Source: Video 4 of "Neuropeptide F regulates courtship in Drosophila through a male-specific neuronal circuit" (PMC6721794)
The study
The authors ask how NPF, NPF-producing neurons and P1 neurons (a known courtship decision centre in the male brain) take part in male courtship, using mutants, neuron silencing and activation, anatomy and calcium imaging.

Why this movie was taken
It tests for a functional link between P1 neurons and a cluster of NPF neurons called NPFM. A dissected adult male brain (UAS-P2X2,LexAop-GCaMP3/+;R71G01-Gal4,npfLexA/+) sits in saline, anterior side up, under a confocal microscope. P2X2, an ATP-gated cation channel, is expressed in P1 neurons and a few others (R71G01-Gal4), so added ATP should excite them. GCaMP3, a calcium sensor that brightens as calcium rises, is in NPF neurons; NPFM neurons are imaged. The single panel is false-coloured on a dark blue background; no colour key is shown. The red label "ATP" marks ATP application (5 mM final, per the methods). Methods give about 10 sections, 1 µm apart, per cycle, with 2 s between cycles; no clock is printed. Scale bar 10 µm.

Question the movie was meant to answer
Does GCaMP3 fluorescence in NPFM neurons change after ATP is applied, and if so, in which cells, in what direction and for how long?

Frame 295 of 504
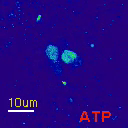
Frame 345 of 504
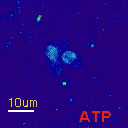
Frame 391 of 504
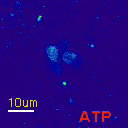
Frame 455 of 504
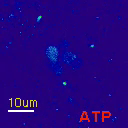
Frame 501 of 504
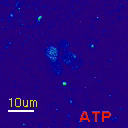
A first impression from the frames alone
Two NPFM cells under the same ATP bath recover very differently, so their brightness order reverses. Seen: both somata hold raised GCaMP3 at frame 295. The first then falls from about frame 310 and is back at its pre-ATP level by 345. The neighbour keeps most of its signal, becomes the brighter cell from about frame 350 and is still above its own rest at 501. Inference: NPFM may contain cells with different input, calcium clearance or intrinsic persistence, so the P1-linked drive could produce one transient and one lasting output. A lasting state in a peptide neuron would suit slow modulation of courtship. General bleaching or gain loss cannot produce opposite outcomes in neighbouring cells, but a tilt or depth shift affecting mainly one cell could add to it.

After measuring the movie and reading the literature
Neighbouring courtship neurons recover differently; the paper plots it
In one fly brain, two neighbouring courtship-related cells brightened after the same stimulus, then one faded below its starting level while the other stayed bright; the paper's supplementary figure already plots this, apparently with the two cells' labels swapped, and focus drift may exaggerate it.

Two NPF-M cell bodies lie side by side in this dissected male brain. After ATP, meant to excite P1 neurons, both brighten and then part company. I registered the movie, converted false colour to intensity and measured each cell. The right cell, brighter at rest and first to respond, is 50% above rest at frames 250-300, reaches rest around frames 346-363 and sinks to 53% below it. The left cell is 74% above rest in the same window and still 24% above at the end. The order reverses at frame 343, and all 100 region placements agree. The observation is right, for one pair in one brain, except that the right cell does not settle at rest.

The interpretation cannot be decided. There is no washout, so persistence cannot be told from continued drive; cell identity is unknown; depth was not recorded in the movie. In Video 3 both cells decay similarly and end below rest, 0 of 1 repeats, as in Figure 6B.

The field is also unstable. All four bright particles dim, by 18 to 57%, and the dim cell beside the right one loses 53%, its far edge 71%, partly in the very window when the right cell fades. Divided by that neighbour, the right cell simply returns to rest (1.08-1.10). So its fall below rest needs no biology. Figure 8D shows similar uneven undershoot in other neurons. The left cell's slower decay is sturdier: it ends above rest against all seven local references, though by only 20% against two of them, and the bottom of the cell is already back at rest. Its outline had changed before the peak but stayed stable afterwards. I favour real transients of unequal length plus local signal loss (57%), with drift as the main cause a close rival (40%).

None of this is new. Figure 6-figure supplement 1 shows this brain with all three curves; the text uses only peak rises. One detail seems unreported: my left-cell curve fits the curve labelled 2, and my right-cell curve the one labelled 1 (errors 8 and 7 points, against 47 and 46 for the printed assignment), while panel A labels left as 1 and right as 2. The labels look exchanged, which leaves the paper's claim untouched.

Transient and persistent responses to one drive are known for female pC1 activation across brain regions (PMC7787663). A red reference, washout and identified cells in several brains would settle whether NPF-M cells differ.

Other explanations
1. Tilt or depth drift makes most of the difference in decay (about 40%). For: losses vary with place (18-57% in 4 of 4 particles; 53% beside the right cell, 71% at that cell's far edge), the upper cell reappears as the right one fades, the left outline changed before its peak. Figure 8D, a different set of neurons in the same type of preparation, also has neighbouring regions ending at about -50% and about 0%, so position-dependent undershoot is not special to NPF-M cells. Against: the left pattern is stable after its peak, and the right cell dims as a whole with near-constant area to frame 440.
2. Uniform bleaching or gain loss alone (about 2%): cannot leave +24% and -53% in neighbours.
3. Colour-map, saturation or compression artefact (about 1%): recovered curves match the authors' own intensity curves within 7-8 percentage points.
4. Unequal ATP arrival, P2X2 desensitisation or unequal P1 input, instead of intrinsic persistence: sub-cases of the best explanation, untested. The authors say ATP diffusion and final concentration vary across samples.

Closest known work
PMC6721794 (source, opened): same brain, same curves in Figure 6-figure supplement 1B. Nothing in the observation is new; only the apparent label exchange is not mentioned there.
PMC7787663 (opened in passages), the nearest other paper: activating female pC1 neurons gives transient and minutes-long responses across the brain after light-off. Same: both response types to one drive. Differs: female, many regions, stimulus removed; not cells of one peptide cluster. It cites Jung 2020 and Zhang 2019 for male pCd neurons maintaining a P1-triggered state; I did not open those.
PMC6800437 (opened in passages): another peptide cluster (DSK, with MP1 and MP3 cells) interacting with P1; no decay comparison in the passages I read.
PMC4749567 (search abstract only): P1 activation produces a persistent behavioural state.
My searches found no report of transient versus lasting NPF-M cells.

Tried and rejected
- Uniform bleaching as sole cause: rejected by opposite end levels.
- Colour-map artefact: rejected by agreement with published curves.
- A particle as the one correction: rejected, the references disagree (left ends at 1.20 to 3.13 times rest).
- Region placement as cause: rejected, 100 of 100 variants agree.
- Measuring from the post-ATP trough instead of pre-ATP rest: left ends +69%, right -36%; same conclusion.
- Video 3 with fixed regions suffered from drift and the automatic tracker merged the cells; both replaced by the registered measurement.
- Video 5 and Figure 8 as a repeat: other neurons, neurites.

